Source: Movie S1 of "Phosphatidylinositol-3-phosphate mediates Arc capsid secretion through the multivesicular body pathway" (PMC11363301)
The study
Arc is a neuronal protein related to retroviral Gag; it was already known to form virus-like capsids that carry RNA between cells. The authors use live imaging, biochemistry and genetics to ask how Arc is assembled, trafficked and released by mammalian cells.

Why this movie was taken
It is part of the basic description of tagged Arc in living cells. A HEK293T cell (human line with no endogenous Arc) expresses HaloArc, mouse Arc with an N-terminal HaloTag, labelled with 200 nM JF549 HaloTag ligand. A companion movie shows HaloTag alone as a control. Single panel, one fluorescence channel, imaged by HILO (highly inclined thin-sheet illumination). Colour is a false-colour intensity scale: warmer means brighter. The printed clock runs from 0 to 998 s; with about 500 distinct frames this suggests roughly 2 s per frame, but the interval is not stated for this movie. The length of the white scale bar is not given.

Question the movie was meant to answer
How is HaloArc distributed inside a living cell, and how does it move over time?

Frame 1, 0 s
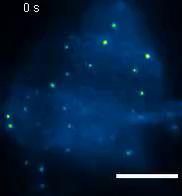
The cell is holding Arc in two forms at once: a dilute pool spread through its body, and roughly twenty compact clusters standing out from it. Arc descends from a retrotransposon Gag protein, and other work shows that it can oligomerise into capsids that carry RNA between cells. HEK293T cells make no Arc of their own, so the visible protein is HaloArc, built without neuronal partners or synaptic activity to direct it.

The faint haze, which extends into a process at one side, is probably HaloArc as monomers or small oligomers, plus some out-of-focus signal and any unbound dye. The puncta differ widely in JF549 intensity, so they probably hold different numbers of HaloArc molecules, though depth in the light sheet also matters. Each is near the optical blur limit, so a capsid, several capsids, a loose aggregate or a loaded vesicle would look alike. The puncta are scattered, with a bright pair at one margin and a few dim ones beyond the main cell body, either in thin protrusions or outside the cell.

The movie will test whether puncta stay tethered, diffuse or travel along directed paths, as motor-driven vesicles would. A single frame cannot tell, and the HaloTag-alone control must show that clustering needs Arc.

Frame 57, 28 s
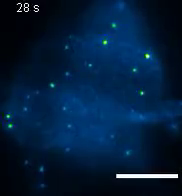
The cell is holding its HaloArc clusters in place: over 28 s almost every punctum that can be followed keeps its position and roughly its brightness, and none makes a directed run, fuses or splits. Even the close pair at the margin stays separate. A capsid-sized particle free in cytosol would be expected to wander by micrometres in this time, so these puncta are probably restrained. They could be bound to membrane or cytoskeleton, docked on slow organelles, caught in larger aggregates, or stuck to the coverslip. That last option is most plausible for the dim puncta beyond the cell body, which are equally still.

A few faint puncta become slightly clearer or dimmer, too little to separate assembly or exchange with the dilute pool from focus and noise. The haze also looks unchanged, although its molecules could be diffusing fast without altering the pattern. Occasional motor-driven runs remain possible later.

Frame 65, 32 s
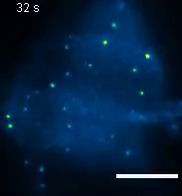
The HaloArc clusters remain held in place: across these 4 s every punctum that can be followed stays where it was, including the close pair at the margin, the faint ones at the base of the process and those beyond the cell body. The uppermost bright punctum dims slightly, but a change that small could be focus or noise and need not mean that it is losing Arc.

The short interval still says something about transport. In other mammalian cells, vesicles pulled by kinesin or dynein often move at around 1 µm/s, so an active run would probably carry a punctum several micrometres in this time, a visible fraction of a HEK cell's width. None does so here, which fits restraint of the puncta but does not identify what holds them, and runs separated by long pauses could still appear later.

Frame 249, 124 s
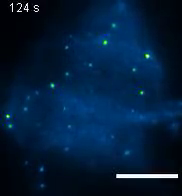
The cell keeps its HaloArc clusters restrained for another 92 s. Nearly every punctum stays within about its own width of where it was, and none that can be followed makes a sustained run, merges or splits. Restraint lasting this long makes a chance pause between motor-driven runs less likely for most of them. A few dimmer puncta near the lower edge shift very slightly while brighter ones hold still, which hints at local jiggling on a tether or slow organelle rather than drift of the whole cell, though the shifts are close to the measurement limit.

The lower member of the marginal pair becomes dimmer late in the interval while its neighbour stays bright. Uniform bleaching would not explain that alone; a small change in depth is the simplest guess, and loss of HaloArc is possible. The uppermost punctum brightens and dims again, supporting focus or noise for its earlier dimming. The dilute pool looks unchanged, with no sign of large-scale recruitment into clusters.

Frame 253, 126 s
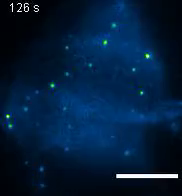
The cell did not visibly rearrange its HaloArc in these 2 s. The bright puncta stay where they were, including the marginal pair, and so do the dim ones beyond the cell body. The lower member of the pair is still the dimmer one, so its earlier loss of signal has neither recovered nor progressed noticeably.

The faintest spots are less reliable: one near the base of the process and another near the upper-left margin almost vanish, while several dim puncta in the lower cell body weaken in place. Small HaloArc assemblies moving through the light sheet could do this, but at this signal level noise and video compression explain it equally well, as they do the faint threads now seen in the haze. The restrained behaviour is therefore established only for the brighter puncta, and a faster population of small, dim particles could go undetected.

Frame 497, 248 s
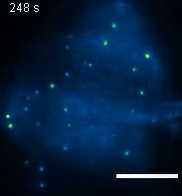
The cell still holds its bright HaloArc clusters in place, but dimmer puncta in the lower cell body make small net moves. One creeps slowly toward the process side. Another, near the lower edge, shifts the opposite way, mostly between about 166 and 208 s, then stays there. Each moves by about half its width, and a punctum between them also shifts slightly, toward the upper body. The differing directions argue against drift of the whole cell and fit slow shifting of whatever they are attached to, perhaps a membrane or cytoskeletal mesh. All are far too slow for a sustained motor-driven run.

The lower member of the marginal pair has regained its brightness, so its earlier dimming was probably a change in focus or noise rather than lasting loss of HaloArc. A punctum in the lower body on the process side, clear up to 124 s, instead stays a faint smudge. A faint punctum within the process is visible by 166 s and persists; a trace of it could already be seen at 124 s, so it was probably near the detection limit rather than newly assembled. The dilute pool shows no clear depletion that would indicate large-scale assembly.

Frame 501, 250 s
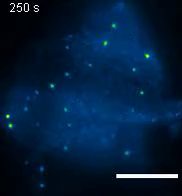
The cell did not visibly redistribute its HaloArc in these 2 s. The bright clusters, including the marginal pair, hold position, as do the dim ones beyond the cell body. The two puncta that crept earlier make no further move larger than frame-to-frame flicker, so their shifts are still best read as slow or intermittent slippage of an attachment rather than the start of transport.

The dilute pool looks grainier, and the faint companion of one mid-body punctum nearly disappears. Because the graininess appears across much of the cell at once, video compression explains it better than sudden assembly of many small Arc oligomers.

The haze is also uneven, with a dimmer zone in the upper-middle body that persists through both frames. It could be the nucleus or an organelle-rich region holding less HaloArc, or simply less cell depth in the light sheet; without a nuclear marker, the puncta overlying it cannot be assigned to a compartment.

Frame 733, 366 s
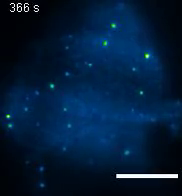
The cell keeps its HaloArc clusters restrained for another 116 s, with no sustained run, fusion or splitting among those that can be followed. The lower-edge punctum resumes its creep away from the process, mostly between about 310 and 340 s, and ends about a third of its width from where it was, somewhat dimmer. The faint punctum within the process creeps about as far in roughly the opposite sense, toward the upper cell body and slightly inward. Renewed movement in the same direction after a pause, alongside a different path elsewhere, supports slow slippage or remodelling of whatever holds each one, perhaps membrane or cytoskeleton, over active vesicle transport.

The lower member of the marginal pair dims again from about 328 s while its neighbour stays bright. Because its earlier dimming reversed, a change in depth remains likelier than disassembly.

The faint companion of an upper mid-body punctum is visible again from 288 s and stays at a fixed separation, so its near-disappearance was probably a detection limit. A very faint spot emerges near the lower edge late on; focus, arrival or assembly could each explain it. The dilute pool shows no clear recruitment into clusters.

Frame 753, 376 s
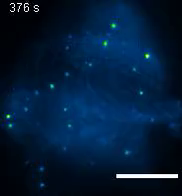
The cell keeps its HaloArc clusters restrained over these 10 s: every bright punctum, the marginal pair and the dim puncta beyond the cell body hold position, with no run, fusion or splitting. The lower member of the pair stays dimmer than its neighbour, and the lower-edge creeper makes no further clear move.

The dilute pool now gives a slightly better view of the dim zone in the upper-middle body, which looks rounded with a faint curved lower border. That shape makes a nucleus, or another large compartment holding less HaloArc, somewhat more plausible. HaloArc is roughly 80 kDa, large enough to cross nuclear pores slowly by passive diffusion, though Arc is known to enter nuclei in neurons. The border sharpens within one 2 s step, as faint detail changes across the whole cell, so video compression probably altered its visibility and HaloArc need not have moved. The same step removes the faint spot near the base of the process, so its loss cannot be read as disassembly or departure.

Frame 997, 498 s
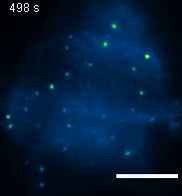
The cell keeps its brighter HaloArc clusters restrained for another 122 s, with no sustained run, fusion or splitting among those that can be followed. The upper member of the marginal pair loses about a quarter of its signal, mostly between about 390 and 450 s, and comes closer to its partner, which earlier had been the variable one. Since both stay in place, separate small changes in depth remain the simplest explanation, though bleaching or loss of HaloArc could contribute.

A faint punctum in the lower body, on the process side, is visible again by about 444 s and clear at 498 s. A punctum stood at almost the same site until about 124 s, so a held cluster that returned to the light sheet or rose above detection explains it better than new assembly. Another faint spot, in the central body toward the process, becomes visible around 400 s and stays; it had no clear predecessor there, and arrival in the sheet or assembly could each produce it.

The spot near the base of the process is back by 396 s, so its earlier loss was a detection limit. The curved border of the dim zone fades while the zone itself persists, so that outline is now weaker evidence for a nucleus. The dilute pool shows no clear depletion.

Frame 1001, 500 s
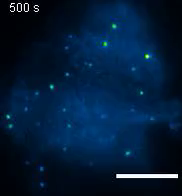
The cell did not visibly redistribute its HaloArc in these 2 s. The brighter clusters, both members of the marginal pair and the dim puncta beyond the cell body all hold position, so the restraint seen so far now spans about half the recording. The uppermost punctum dims slightly, within its usual flicker.

The punctum that had returned in the lower body, on the process side, fades to a barely visible smudge, and a very faint spot between the two uppermost bright puncta disappears. Meanwhile, the faint companion of the upper mid-body punctum becomes clearer. Small Arc assemblies leaving or entering the light sheet could do this, but the haze changes texture across the whole cell in the same step, so video compression is the likelier cause. That lower-body punctum is evidently close to the detection limit, and the haze gives no evidence of exchange with the clusters.

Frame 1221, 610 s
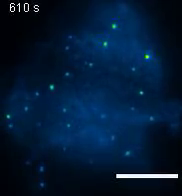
The cell keeps nearly all its HaloArc clusters restrained for another 110 s, with no sustained run, fusion or splitting among those that can be followed. The faint punctum just beside the process creeps a fraction of its width away from it, gradually from about 520 s. That fits slow movement of a local attachment better than motor-driven transport or drift of the whole cell.

The main change is in brightness, and it differs from cluster to cluster. The punctum within the process gains more than half its signal, while the brightest punctum, on the upper margin, loses about a fifth between about 510 and 562 s. The lower member of the marginal pair dims again, mostly from about 556 s, while its partner changes little. Bleaching cannot explain a gain, and small separate changes in depth would account for this mixture, although the process punctum could also be taking up HaloArc.

The lower-body punctum on the process side is clear again by 518 s and stays at the same site, so its fading at 500 s was a detection limit. The dilute pool looks slightly fainter, including along the process; bleaching or focus explains this better than recruitment, since most clusters do not brighten.

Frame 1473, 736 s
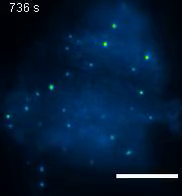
The cell still keeps its brighter HaloArc clusters restrained, while individual clusters change brightness strongly in both directions over these 126 s. The lower-body punctum on the process side roughly doubles its signal between about 610 and 650 s and keeps it. Over the same period the punctum near the lower edge that had crept away from the process fades in place to a trace. The second bright punctum from the top also brightens by about 652 s and stays brighter, while the uppermost one changes little. Bleaching cannot explain gains; separate small changes in depth probably can, though addition or loss of HaloArc is possible.

Movement is slow and local. The punctum within the process creeps a fraction of its width toward the cell body, mostly by about 652 s. The brighter one near the lower edge, below the process, shifts slightly outward late on. These separate paths again fit slippage or remodelling of local attachments better than drift of the whole cell or motor-driven transport.

The faint companion of the upper mid-body punctum is lost by 652 s and stays undetected, while a faint spot emerges near the upper-left margin from about 694 s; the central-body spot weakens from about 700 s. Movement through the light sheet, assembly or disassembly, or the detection limit could explain these. The dilute pool shows no clear depletion.

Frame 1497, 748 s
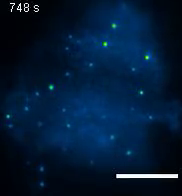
The cell did not visibly redistribute its HaloArc in these 12 s. All the brighter clusters, the marginal pair and the dim puncta beyond the cell body hold position, with no run, fusion or splitting. The second bright punctum from the top keeps most of its recent gain in brightness, so that was more than momentary flicker, although a lasting change in depth would explain it as well as added HaloArc.

The punctum near the lower edge, below the process, looked slightly elongated at 736 s and is rounder now. Two unresolved particles or a brief shift on its attachment could stretch a punctum this way, but the change is close to the pixel limit and compression could produce it. Its centre stays where the earlier outward shift left it, so that small shift does not depend on the elongated shape.

The faint spot near the upper-left margin persists, while the companion of the upper mid-body punctum remains undetected. The dilute pool shows no clear depletion.

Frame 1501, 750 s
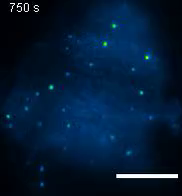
The cell did not visibly redistribute its HaloArc in these 2 s. The brighter clusters, the marginal pair and the dim puncta beyond the cell body all hold position, and the second bright punctum from the top stays brighter than it was before its recent gain. Their restraint therefore now spans three quarters of the recording.

Only the faintest signals change. A dim spot becomes distinguishable again among the puncta near the marginal pair, at a site where one was visible for roughly the first 370 s, while one in the central lower body and another at the lower edge almost vanish. Small HaloArc assemblies crossing the light sheet could do this, but the haze changes texture across the whole cell in the same step. Similar cell-wide changes came at about 126, 250, 376, 500 and 626 s, a spacing of roughly 125 s that suggests periodic video encoding rather than a cellular rhythm. Faint appearances or losses at these steps should not be counted as Arc assembly, disassembly or release unless they persist.

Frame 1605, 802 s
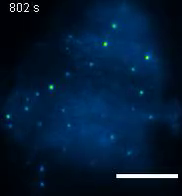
The cell keeps its HaloArc clusters restrained for another 52 s, with no sustained run, fusion or splitting. The clearest movement is a small step by the faint punctum beside the process. Between about 776 and 784 s it shifts by up to a third of its width along the process, outward, without coming closer to it, and it then settles. Its earlier creep was away from the process, at right angles to this step, so it probably wanders on a loose or remodelling attachment rather than being carried along one track.

Individual clusters also change brightness in opposite directions. The bright punctum above the marginal pair gains slightly, while the uppermost one dims a little and the punctum near the lower edge, below the process, loses about a third of its signal. Uniform bleaching cannot produce this mixture; small, separate depth changes can, although gain or loss of HaloArc is possible.

The dim spot that became visible again near the marginal pair at 750 s persists at the same site, so it is probably the particle held there early in the recording, which had been below detection. The dilute pool shows no clear depletion.

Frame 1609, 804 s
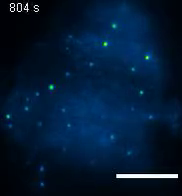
The cell did not visibly redistribute its HaloArc in these 2 s. The brighter clusters, the marginal pair and the dim puncta beyond the cell body all hold position, with no run, fusion or splitting.

The faint punctum beside the process keeps the position it took after its recent step, within its frame-to-frame flicker, so nothing here shows it being pulled back or carried on. A very faint smudge in the central lower body weakens in place, and the haze around it changes only in fine texture. Small HaloArc assemblies leaving the light sheet could cause such fading, but at this signal level noise or compression is enough.

The mixed brightness changes of the last interval have not clearly reversed, though 2 s is too short to separate a change in depth from gain or loss of HaloArc.

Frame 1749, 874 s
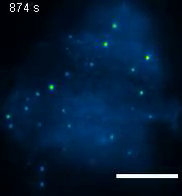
The cell keeps its HaloArc clusters restrained for another 70 s, with no sustained run, fusion or splitting among those that can be followed. The most informative change is the return of the faint companion beside the upper mid-body punctum. It is detectable again by about 840 s and persists at its former separation. A freely diffusing particle would be unlikely to return to exactly that site, so its absence since 652 s is better read as a detection limit or a small depth change than as disassembly. The two particles may share a support, such as a membrane or cytoskeletal patch.

The second bright punctum from the top loses a little of its earlier gain from about 840 s without moving noticeably, which slightly favours depth over lasting addition of HaloArc, though bleaching could contribute. The lower member of the marginal pair looks somewhat brighter, within its earlier range. Other shifts are no larger than flicker, and the dilute pool shows no clear depletion.

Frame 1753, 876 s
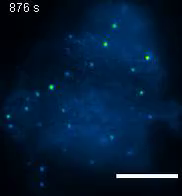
The cell did not visibly redistribute its HaloArc in these 2 s. The brighter clusters, the marginal pair and the dim puncta beyond the cell body all hold position, with no run, fusion or splitting.

The haze changes texture across the whole cell again, about 126 s after the last such step. This recurrence strengthens the case for periodic video encoding, since nothing else in the cell changes with it. At the same step a smudge at the lower edge sharpens into a distinct punctum, a faint spot near the upper-left margin blurs away, and the companion of the upper mid-body punctum weakens to a trace. Small HaloArc assemblies crossing the light sheet could produce such changes, but their timing makes a detection effect likelier. The lower-edge punctum probably marks a dim particle already held there, and its clearer signal should not be read as new Arc assembly unless it continues to brighten.

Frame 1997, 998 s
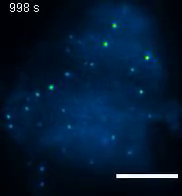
The cell ends the recording with its HaloArc clusters still restrained: in nearly 1,000 s, no punctum that can be followed makes a sustained run, fuses or splits. Two lower-body puncta make small shifts between about 915 and 970 s. One moves toward the process by about a third of its width, while the other steps slightly toward the lower edge. A brighter punctum above the process shifts by a similar amount toward the upper body, from about 945 s. Their directions differ, so local slippage or remodelling of attachments remains the best guess.

A punctum between the marginal pair and the bright punctum above it gains signal again and is now several times brighter than at the start, after a gradual rise at one site. That makes it the best candidate for slow addition of HaloArc, though a slow change in depth would look alike. The uppermost punctum regains brightness by about 936 s, and the companion of the upper mid-body punctum is clear again at its old site, both favouring depth or detection limits over assembly. The lower-edge punctum that sharpened at 876 s persists without brightening.

HaloArc therefore appears as a dilute pool plus long-lived, slow clusters. The movie shows no clear release or large-scale recruitment, and cannot establish whether the clusters are capsids, what holds them, or how fast molecules in the pool move.

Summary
HEK293T cells make no Arc of their own, so all the HaloArc here assembles without neuronal partners. From 0 s the cell held a dilute pool, probably monomers or small oligomers, and about twenty compact clusters of differing brightness. Most clusters stayed traceable to 998 s. None that could be followed made a sustained run, fused or split, so they are probably held by membrane, cytoskeleton, slow organelles or the coverslip.

Restraint was not complete. Several puncta crept steadily by half a width to a full width over the recording, and a punctum within the process moved nearly two widths toward the upper cell body and inward, from about 200 to 998 s. Neighbours often moved differently, which argues against simple drift of the whole cell.

Brightness changed both ways. The marginal pair lost a third to a half of its signal, while a punctum near the pair gained about fivefold. A lower-body punctum on the process side was clear at 28-124 s, faded, returned from about 444 s and doubled near 630 s. The pool faded by roughly 10-25% in the body and by more than a third in the process; bleaching or focus could explain much of this.

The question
Partly answered. The distribution is clear: HaloArc forms a dilute pool plus scattered puncta. The brighter puncta persist for over 16 minutes and move only by slow, local shifts, with no visible long-range transport.

That restraint need not be general. In the companion HaloArc and Rab5 movie, an Arc cluster travels almost a scale-bar length in about 12 s together with Rab5 signal, so clusters in another cell can be carried on or with endosomes. This movie has no organelle marker, so it cannot say whether its clusters sit on the same compartment.

The movie does not show how fast molecules in the pool move, and dim or fast particles could escape detection at roughly 2 s per frame. It cannot tell capsids from aggregates or loaded vesicles, or demonstrate release. The HaloTag-alone movie shows mostly diffuse, quickly changing signal with some dim fixed points, several of which vanish abruptly. It lasts only about 5 s, so it supports a need for Arc in forming bright clusters but does not test their long restraint. One cell cannot show how typical this is.

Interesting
First, the punctum near the marginal pair brightened gradually at one site while other clusters faded. HaloArc may join existing clusters slowly, but depth could explain it. Confidence in the gain is high, in growth low. Pulse-chase with two HaloTag ligands, imaged as z-stacks, or FRAP would test it.

Second, the punctum in the process kept creeping while the haze in the process weakened. From about 610 s the lower border of the process shifted in the same sense, so the punctum may be carried by a narrowing process rather than moved on its own. Confidence in the movement is high, in the cause low. A membrane marker with actin, microtubules and endosomes would help.

Third, three dim puncta lay beyond the main cell body. One stayed almost still, one crept about half its width toward the cell, and one moved about its own width along the cell margin and faded. The two that moved are less likely to be dye stuck to the coverslip and could lie in thin protrusions; released Arc remains possible for all three. A membrane marker, a cell-impermeant HaloTag ligand and a dye-only control would distinguish these.

